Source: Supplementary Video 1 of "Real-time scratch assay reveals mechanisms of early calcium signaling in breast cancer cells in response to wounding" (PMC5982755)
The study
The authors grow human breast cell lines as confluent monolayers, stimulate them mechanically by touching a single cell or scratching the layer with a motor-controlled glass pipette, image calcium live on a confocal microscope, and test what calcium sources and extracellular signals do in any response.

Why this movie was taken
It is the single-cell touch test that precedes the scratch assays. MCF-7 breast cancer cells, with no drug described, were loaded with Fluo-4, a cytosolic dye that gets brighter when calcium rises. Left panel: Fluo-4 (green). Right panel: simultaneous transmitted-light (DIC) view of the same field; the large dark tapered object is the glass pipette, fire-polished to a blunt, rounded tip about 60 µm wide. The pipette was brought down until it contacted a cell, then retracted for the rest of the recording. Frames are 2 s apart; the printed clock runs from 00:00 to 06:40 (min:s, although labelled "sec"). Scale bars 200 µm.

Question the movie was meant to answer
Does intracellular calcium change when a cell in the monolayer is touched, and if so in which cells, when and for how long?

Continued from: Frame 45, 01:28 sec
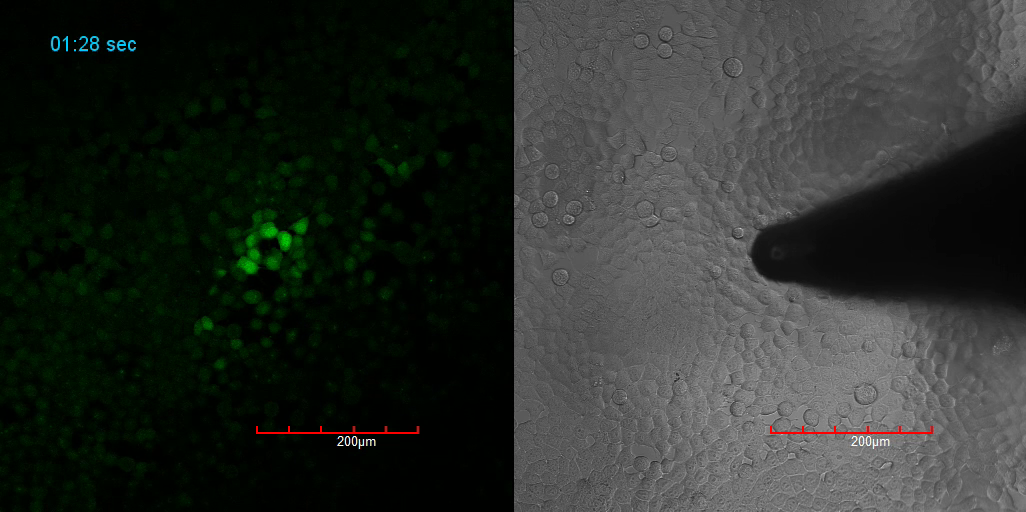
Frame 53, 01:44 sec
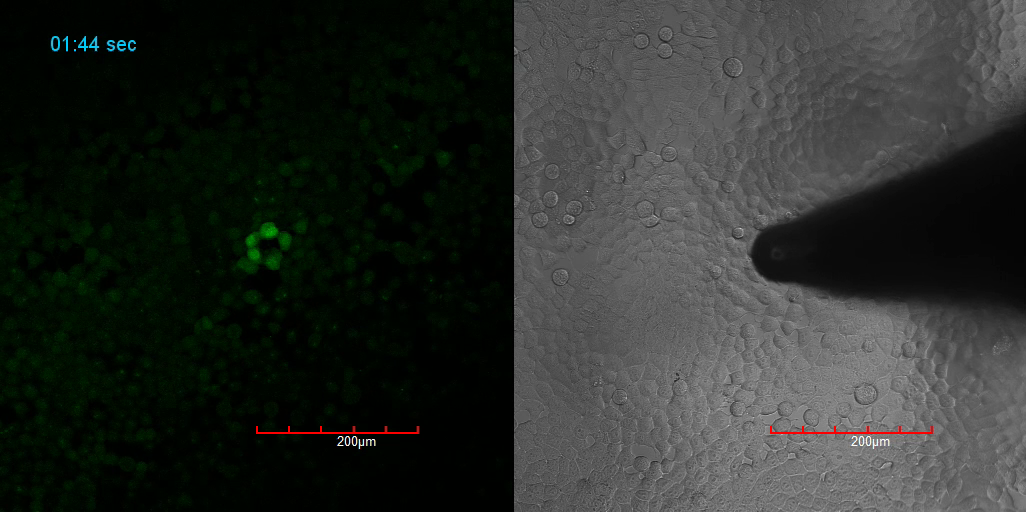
The sheet outside the touched zone has almost fully restored resting calcium, leaving a compact ring of about six cells around the central dark gap still elevated nearly a minute after contact. The ring spans about 60 µm, matching the tip's width, so the long response belongs to cells at or bordering the contact site. The flank pair I called an exception at 01:28 has faded too, as have the tapered cell beside the ring and the cells at its outer corner, so the sustained core is tighter than my 70–85 µm.

The ring itself is now declining, but slowly and unequally: its cell on the shaft side dims clearly, while others hold better. The glass appears to have lifted long before, so this decline does not mark the release of force. It suggests instead that calcium entry is weakening through channel inactivation or membrane repair, although slow dye loss could contribute. No recovered cell flares again, as expected if the messenger was released mainly in one brief pulse, or if responders are temporarily desensitised.

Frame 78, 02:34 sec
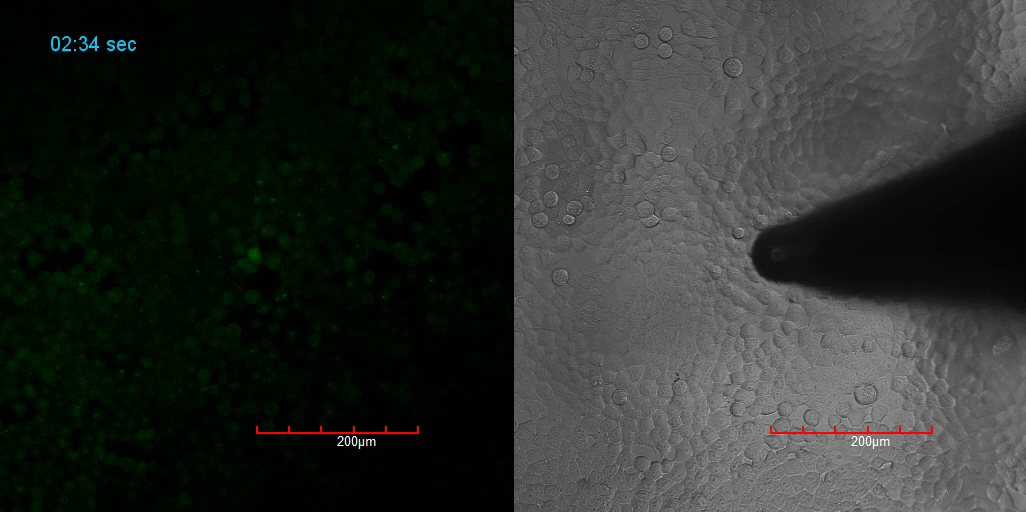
The touched cells are restoring calcium one by one. The ring cell farthest from the second gap, among the brightest at 01:44, declines slowly until 01:52 and then drops sharply over about 10 s. The two adjoining cells on the side ahead of the tip last longer: one fades between 02:08 and 02:18, while the other, one of the two that flared first, stays nearly level at about four times its resting Fluo-4 from 02:18 to 02:34, almost 110 s after contact.

Such unequal endings point to events within each cell, such as channel closure or membrane resealing that lets pumps catch up, rather than one shared messenger decaying. The cell that dropped sharply settles at or slightly above its pre-touch Fluo-4, so it kept its dye and really recovered. The other first responder, across the central gap, declines smoothly without levelling off and is still about twice its resting signal.

Recovery comes more than a minute after the glass lifted, so it reflects repair or closure inside the cells rather than release of force. No second wave forms; one recovered cell on the outer side of the ring brightens modestly around 02:04 and subsides.

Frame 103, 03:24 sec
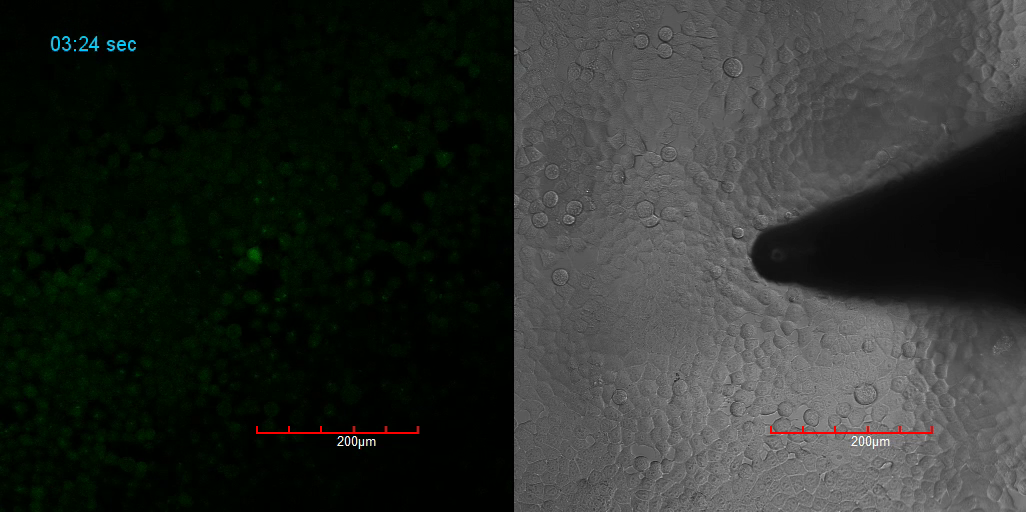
The two cells that flared first now part ways: one raises its calcium again, while the other loses its dye. The ring cell ahead of the central dark gap climbs by about a quarter over these 50 s, from roughly four to five times its resting Fluo-4, about 160 s after contact. Its partner across the gap falls through its own pre-touch level at about 03:18 and keeps fading, while the cells around it hold theirs. Clearing calcium can return a cell to rest but should not take Fluo-4 well below it, so this cell is probably leaking dye through a membrane that has not sealed; sinking out of focus is less likely, because its neighbours stay sharp.

In poked bone cells, dye loss graded the injury, and the severest wounds stayed open beyond 300 s [PMC6205812]. The same touch may thus have left one open cell and one still able to hold its dye. The rise in the second suggests calcium entry outpacing the pumps, through a small wound, a channel that stays open or store-operated entry.

Neighbours do not flare again, so this elevation is not detectably shared: high calcium in one cell does not by itself restart the wave.

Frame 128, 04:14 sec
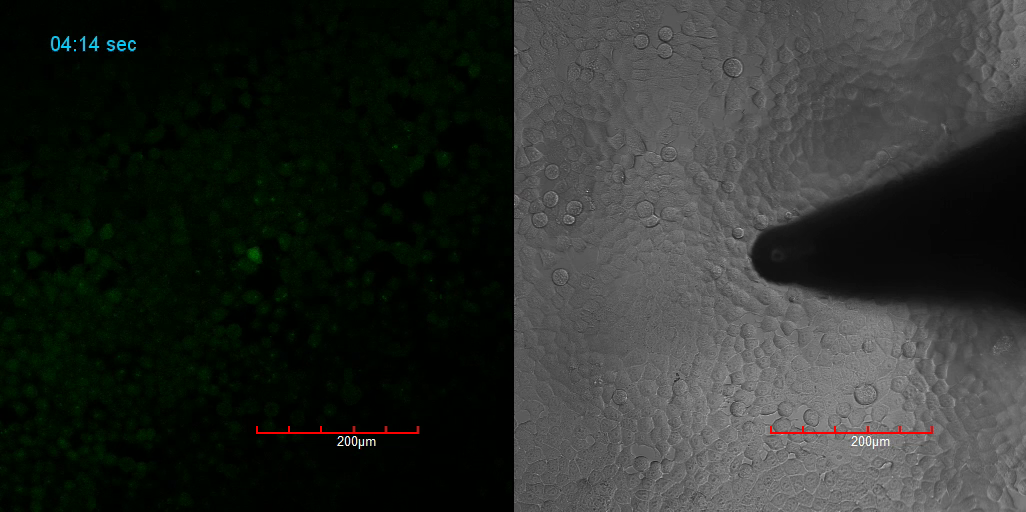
One touched cell holds a calcium plateau about 210 s after the response began, while its fellow first responder keeps losing dye. The plateau cell has stopped climbing and shows no steady rise or fall over these 50 s, at about five times its resting Fluo-4. A finite store emptied once should have been cleared by now, so continuing calcium entry or impaired pumping is the likelier explanation. The cell keeps its shape and its dye, which argues against a large open tear or lysis. The partner across the central gap has sunk to less than half its pre-touch signal, so its membrane has probably failed to seal; the other ring cells stay near rest.

About 190 µm away, beyond the tip, two or three cells beside another dark gap look slightly brighter from about 03:58 to 04:14. The change is small, no front connects them to the touched cell, and the clearest of them was just as bright at 00:00, before any touch, so it is spontaneous activity rather than a late wave.

The pipette appears to have lifted by 00:48, so the plateau outlasts the force by minutes.

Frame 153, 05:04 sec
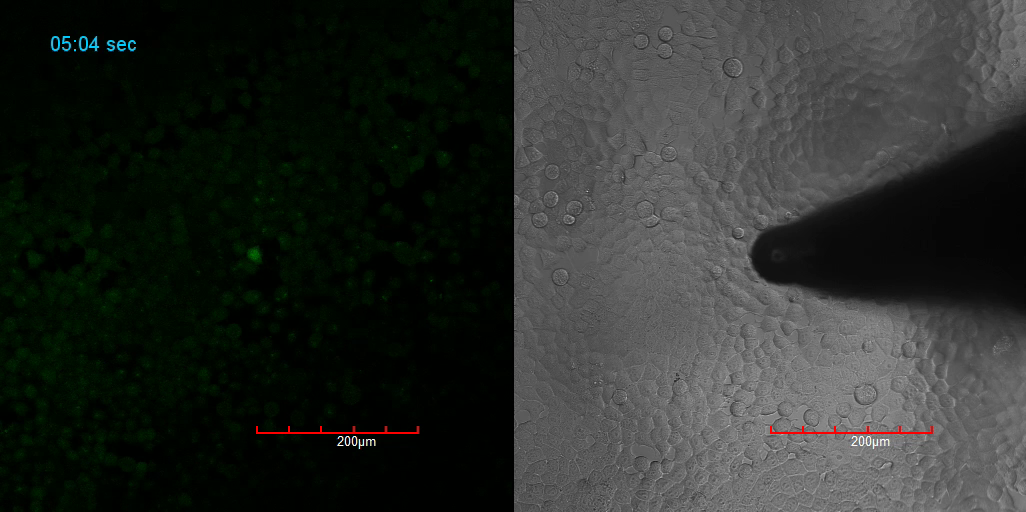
One touched cell still holds its calcium plateau, now about 260 s after the response began. Its Fluo-4 is level and it keeps its outline, so calcium entry and clearance remain nearly balanced. A slow leak, a channel that stays open or weakened pumps would all look like this. Photobleaching or gradual dye loss could also hide a small further rise, although resting cells elsewhere have hardly faded.

The other first responder has now emptied: its Fluo-4 is close to that of the cell-free gap, which has grown to include its place. The loss took minutes rather than seconds, so slow leakage from an unsealed cell fits better than sudden rupture, though late detachment cannot be excluded under the glass. No neighbour flares as it empties, so whatever messenger it may have spilled is too little, too late, or meets receptors that no longer respond.

The two or three cells beside the distant dark gap return toward background from about 04:22–04:30, and no neighbours flare after them. Their brightening was therefore a small, brief, local transient, as spontaneous activity would give. They lie outside the area the wave clearly reached, so they say little about whether earlier responders are desensitised.

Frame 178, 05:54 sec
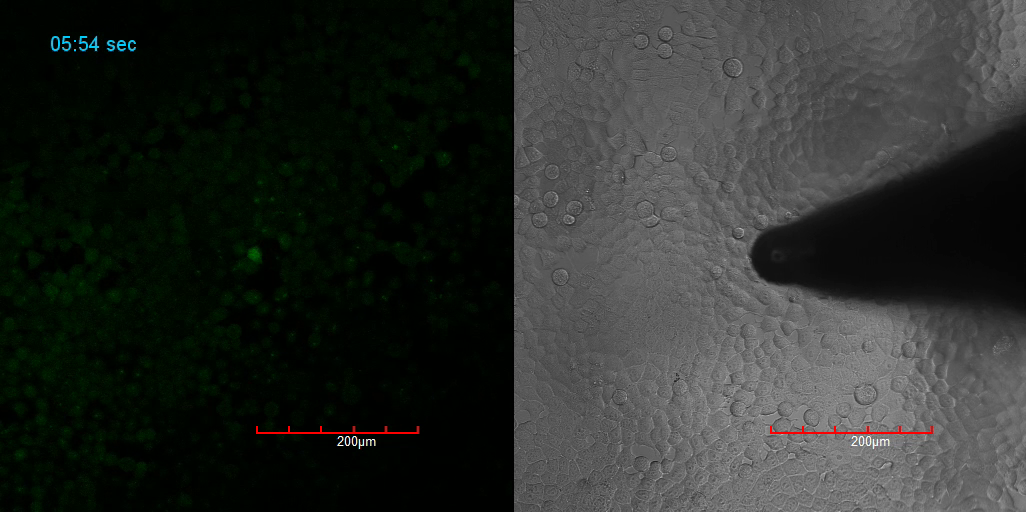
The touched site has not visibly changed: one cell still holds its calcium plateau about 310 s after the response began, and its neighbours stay near rest. Its Fluo-4 drifts down only marginally and its outline is unchanged, so entry and clearance still nearly balance. A plateau this long, many times longer than the 10–20 s transients of most recruited cells, suggests lasting local damage or a persistently open entry route rather than a slow tail of the shared signal. The cell has nevertheless kept its dye and not visibly rounded up, unlike its first-responding partner, so if it is injured the injury is milder.

The sheet is not silent everywhere. Far ahead of the tip, a cell some 270 µm away briefly brightens by about half near 05:50, and another about 400 µm away, which had been climbing slowly for over a minute, peaks near 05:34. Neither is linked to the touched cell by any front, and both lie beyond the wave's clear reach, so this is probably spontaneous activity. No cell beside the plateau cell flares. Whether the earlier responders are desensitised remains open; only a second touch would test that.

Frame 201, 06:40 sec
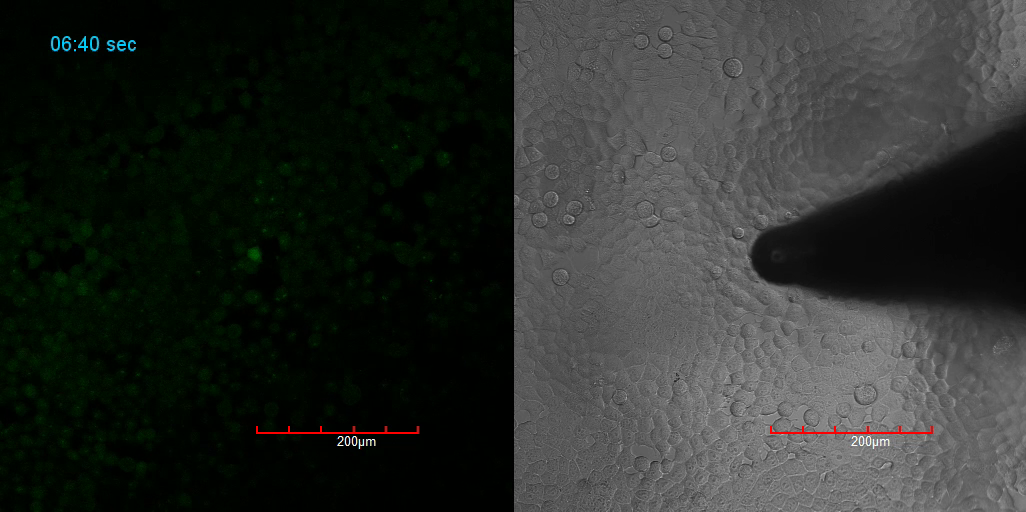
The touched site ends the recording with one cell still at nearly five times its resting Fluo-4 about 355 s after the response began, beside the emptied place of the other first responder. The plateau has drifted down only slightly since 05:54, little enough to be bleaching or slow dye loss, so calcium entry and clearance still nearly balance. Cells near the distant gap brighten again by about as much as they did around 04:14, so that activity recurs on its own, and no new front appears.

Taken together, a contact of only a few seconds raised calcium first in two cells and within 2 s in the ring under the tip, spread to cells well beyond the glass over about 30 s, and left most recruited cells recovered within another minute. Skipped and late-filled cells favour an extracellular messenger such as ATP, but only blocking receptors or gap junctions would settle that. Of the first two responders, one probably never resealed. The other kept its dye, so a small wound and a persistently open entry route in an undamaged cell both still fit, because the movie carries no direct marker of membrane damage.

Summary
Confluent MCF-7 cells keep cytosolic calcium low until local force triggers entry or store release, and they then share the signal with their neighbours. From 00:00 to 00:42 the sheet stayed at rest while the pipette approached and shook. At 00:44 two adjoining cells beneath the tip flared, and by 00:46 a ring of six to eight. The glass appears to have lifted by 00:48, yet cells beyond it kept joining. The front advanced at about 7–10 µm/s until 00:58, then slowed. The farthest recruits, about 200 µm away, rose by 01:14, and a last weak one by 01:28. The recruited radius grew roughly with the square root of time. This slowing and the dim late recruits suggest a diffusing messenger. Skipped cells that filled in later favour an extracellular one, probably ATP: MCF-7 cells raise calcium to ATP through P2Y2-type receptors [PMC2222689] and have been described as gap-junction deficient [PMC5548912].

Pumps probably cleared the calcium once the stimulus faded. Many recruited cells fell within 10–20 s, and nearly all outside the touched zone had recovered by 01:44. The ring recovered cell by cell, mostly by 02:34. The two first responders did not: one stayed elevated through 06:40, and the other sank below its resting Fluo-4 from about 03:18 and emptied.

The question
Yes: calcium rose in the touched cells and then in untouched neighbours. The movie clearly answers that a response occurs, where and for how long. The rest at 00:00, the first flare at 00:44, the spread from 00:46 to 01:28 and the recovery by 01:44 show it; 06:40 shows the lasting elevation in one cell.

It answers the single-cell part only incompletely. The 60 µm tip covers several cells and the first visible response already involves two. Contact and lift are inferred from a mark inside the glass that stops at 00:44 and springs back by 00:48. The pre-contact quiet is a useful internal control, but this is one trial, and nothing here tests the calcium source or messenger. Scratch movies from the same study do: apyrase, a P2Y2 antagonist or thapsigargin confine the response to the wound edge, whereas calcium-free medium leaves the spread but abolishes the lasting edge signal. If touch works like a scratch, ATP and stores carry the wave, and calcium entry sustains the touched cells.

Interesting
1. One of the two first responders dips, climbs again by about a quarter from 02:22 to 03:48, and holds a plateau to the end without re-igniting its neighbours. It could have a slow leak, a persistently open entry route or weakened pumping. The persistence is clear, the cause unknown. Removing external calcium during the plateau, with a membrane-impermeant dye present, would help separate these.

2. The other first responder is the only cell in the field to lose most of its resting Fluo-4, while its neighbours keep theirs. It probably failed to reseal and could have been a source of ATP, as wounded bone cells are [PMC6205812]. The loss is clear; leakage rather than detachment is likely but unproven. A calcium-insensitive cytosolic dye, propidium iodide and an ATP sensor would test it.

3. Recruitment is uneven: the spread stalls on one flank and reaches isolated cells along the shaft across dim ones. Receptor levels may differ between cells, or flow from the lifting glass and the confined space beneath it may steer the messenger. The pattern is fairly certain, the explanation tentative. Uniform ATP and imposed flow would test it.

